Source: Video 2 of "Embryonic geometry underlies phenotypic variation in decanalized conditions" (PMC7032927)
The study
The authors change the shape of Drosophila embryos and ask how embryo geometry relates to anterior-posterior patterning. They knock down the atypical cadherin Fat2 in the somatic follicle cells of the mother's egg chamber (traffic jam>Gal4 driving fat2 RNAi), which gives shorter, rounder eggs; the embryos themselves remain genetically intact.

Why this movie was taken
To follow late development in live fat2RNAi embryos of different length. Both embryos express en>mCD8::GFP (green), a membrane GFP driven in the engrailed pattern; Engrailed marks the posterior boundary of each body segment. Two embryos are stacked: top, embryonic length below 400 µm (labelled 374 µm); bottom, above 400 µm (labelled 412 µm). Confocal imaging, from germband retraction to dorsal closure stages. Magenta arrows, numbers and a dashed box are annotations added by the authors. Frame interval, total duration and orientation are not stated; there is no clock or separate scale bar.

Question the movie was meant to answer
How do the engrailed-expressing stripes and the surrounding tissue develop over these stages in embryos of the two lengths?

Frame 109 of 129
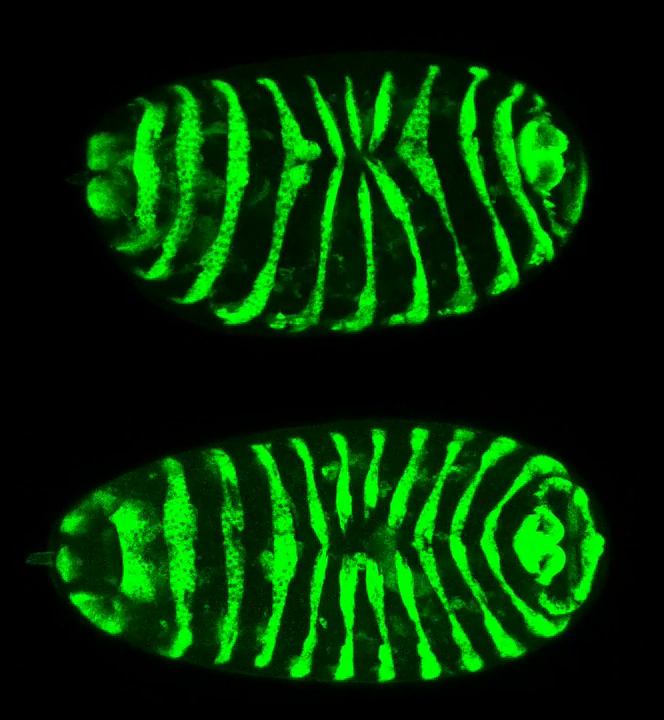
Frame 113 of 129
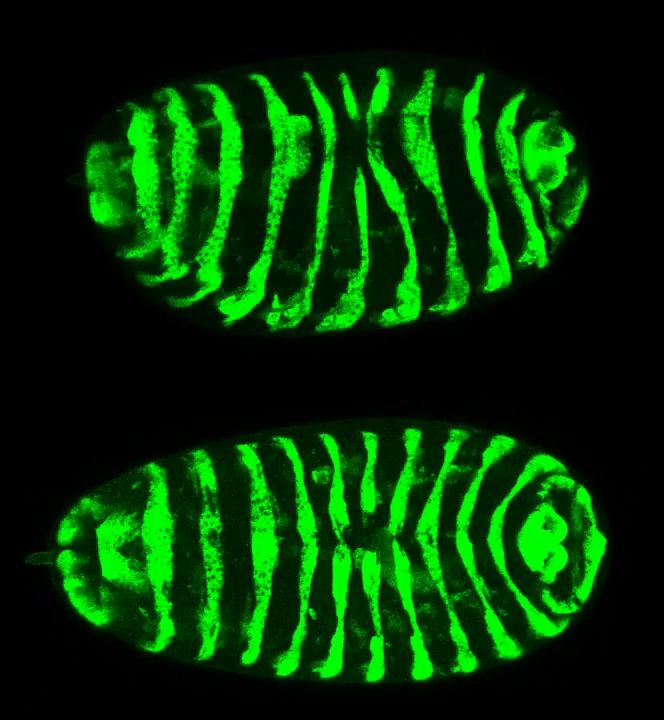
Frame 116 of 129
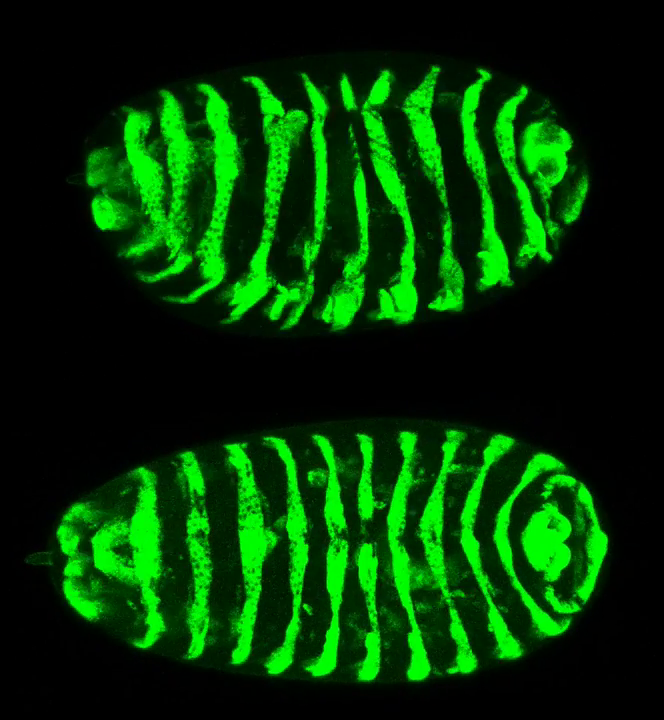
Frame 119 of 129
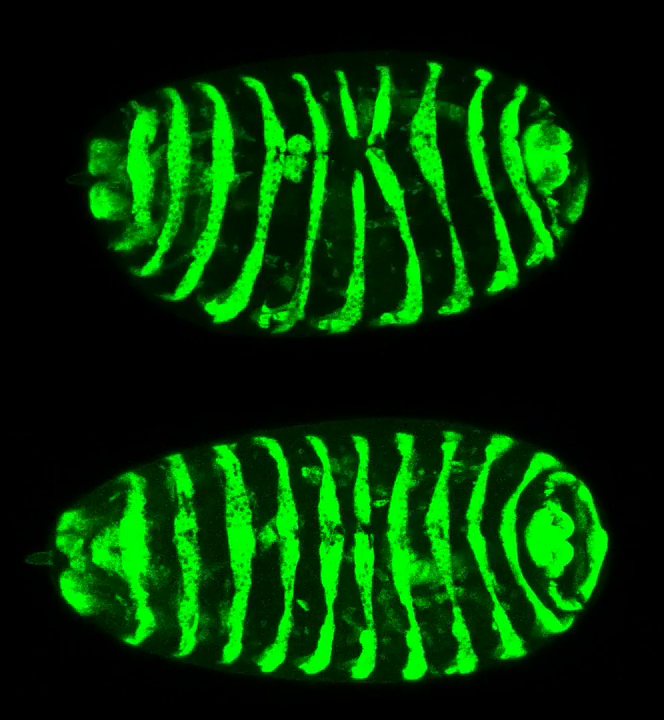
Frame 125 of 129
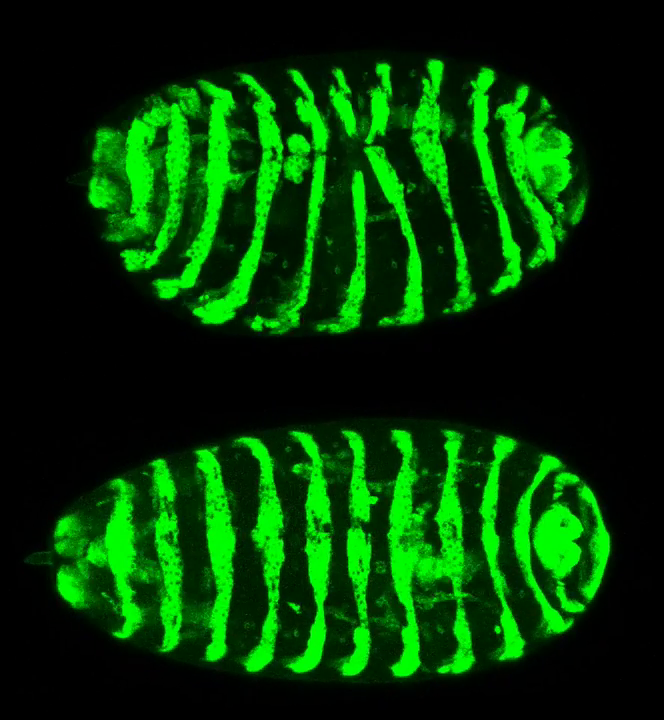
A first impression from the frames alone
The last gap nearly closes, then widens and stays open in the shorter embryo. Seen: the opening narrows to a slit by about frame 109. It widens at the first abrupt body shift near frame 113 and remains open to the end, with the sixth pair's tips facing each other but separated by about 26 µm (about 16 µm at the narrowest). In the longer embryo the same pair nearly joins. Established: zippering normally runs one way to a sealed seam. Inference: a seam at low mechanical reserve was pulled back open. The shorter egg is also visibly wider for its length, so the flanks may have farther to travel or bear more hoop tension. One embryo per length cannot separate these causes.

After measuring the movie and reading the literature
Skipped back stripe moves apart; no tear seen
In one unusually short fly embryo, the two halves of the sixth body stripe are never seen to meet along the back and later drift apart from about 17 to 28 micrometres, while the stripes on either side stay joined, so nothing shows that a closed seam was pulled open.

What this movie cannot test comes first. Only Engrailed cells are labelled, so a hole and unlabelled skin look alike, and tension, muscle activity and egg width are untested. There is one short embryo.

During dorsal closure the two flanks of the fly embryo meet along the back, and each segment normally joins its partner. Here one segment misses. Stripes 5 and 7 join across the midline on either side of the sixth pair, whose tips stop short. The authors box this site and call it a mismatch.

The first reader saw the opening nearly close and then reopen. Part of this holds. The tip distance falls to 17.4 µm at frame 112 and is 27.8 µm at frame 127; flattening the image as a cylinder leaves the change. The sudden jump is unreliable: frames 113, 116 and 121 are smeared and read 37, 40 and 3 µm. Of seven later frames kept, all exceed the minimum, but only five exceed the value at frame 106, and frame 122 falls back to 19.5 µm. Posture may contribute.

That a sealed seam was pulled open is not supported. In no frame kept do the sixth tips touch. The join at stripe 5 stays tight in nine of nine frames, and the one at stripe 7 tightens from 7.5 to 0.7 µm.

Why the tips part is open. Gathered skin spreading out is one inference: spacing between stripes 5 and 7 grows by a similar total amount. But that spacing grows first, the two are not significantly correlated across eleven frames, and in the longer embryo the gap closed while spacing grew. Both tips recede from the level of the neighbouring join, as either spreading or an enlarging small hole would give. The gap's centre also brightens late, which gut, amnioserosa or a hole could explain.

The paper already reports mismatched closure below 400 µm, shows it in Fig. 1E and plots it by length in Fig. 5H. Most short embryos hatch (read from the plot). The widening is not mentioned in passages read. Related defects are known: segments meeting at one dorsal point in pbl embryos, mismatches with occasional tears in Baz RNAi, puckering in formin mutants.

The other two movies cannot test repetition. A membrane or cadherin label in many short embryos, followed to hatching, would decide.

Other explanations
1. An unfinished small hole, never sealed, that enlarges with movement or tension (about 25-30%, overlapping with the bypassed-pair reading). For: brightening core, both tips recede, widening after movements begin, and middle-abdomen defects in non-hatched fat2RNAi cuticles (Fig. 3C-D). Against: neighbouring joins tighten; roughly 75% of embryos below 400 µm hatch (read off Fig. 1 supplement 1D); no marker shows a hole. 2. A sealed seam torn open (about 4%). For: timing after the onset of movement. Against: sixth tips at least 17 µm apart in every frame kept; stripes 5 and 7 do not unzip. 3. Tilt, posture or movement alone (about 15%). For: frames 113, 116 and 121 are artefacts, 122 returns to 19.5 µm after the strongest movement, only 5 of 7 later frames exceed the frame-106 value, and real 3D tilt was not measured. Against: last three kept frames are all 25.7-27.8 µm; unrolling leaves the change. 4. Wider flanks or hoop tension: untested; one embryo per length.

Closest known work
Nearest: PMC7032927 (source, opened): same mismatch and length dependence; the late widening is not described. PMC3140500 (opened by keyword): pbl knockdown and mutants misalign segments, with rows of hairs meeting at one point near the dorsal midline, and Kr or ptc knockdown gives a closed hole with misaligned sheets; similar convergence, genetic rather than egg-shape cause. PMC6469929 (opened by keyword): segment mismatches and epithelial tears in a small fraction of Baz RNAi embryos; flanks normally adjust front width to align segments. PMC9102720 (opened by keyword): puckering in formin mutants, thought to come from mismatched sheets, with most embryos still closing. PMC7665897 (opened by keyword): midline sealing defects in step mutants and MLCK-CA embryos. Left as new: only a fluctuating widening of one gap in one embryo. No paper on reopening in short or round embryos was found in a limited set of searches.

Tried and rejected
Abrupt widening at frame 113: rejected, distorted frame; back to 20.2 µm at 115. Apparent closure at 121 (3 µm): rejected for the same reason. Foreshortening as sole cause: not supported by cylindrical unrolling. General unzipping: not seen at stripes 5 and 7. My own earlier claim that gap and stripe spacing grow in step: withdrawn; spacing leads and the correlation is not significant. Hole versus skin by brightness: inconclusive. Correlation with the previous frame as an objective movement filter: did not separate set-aside frames from the frames after them. Dark-run table for the longer embryo mixed interstripe gaps and was replaced by stripe windows.

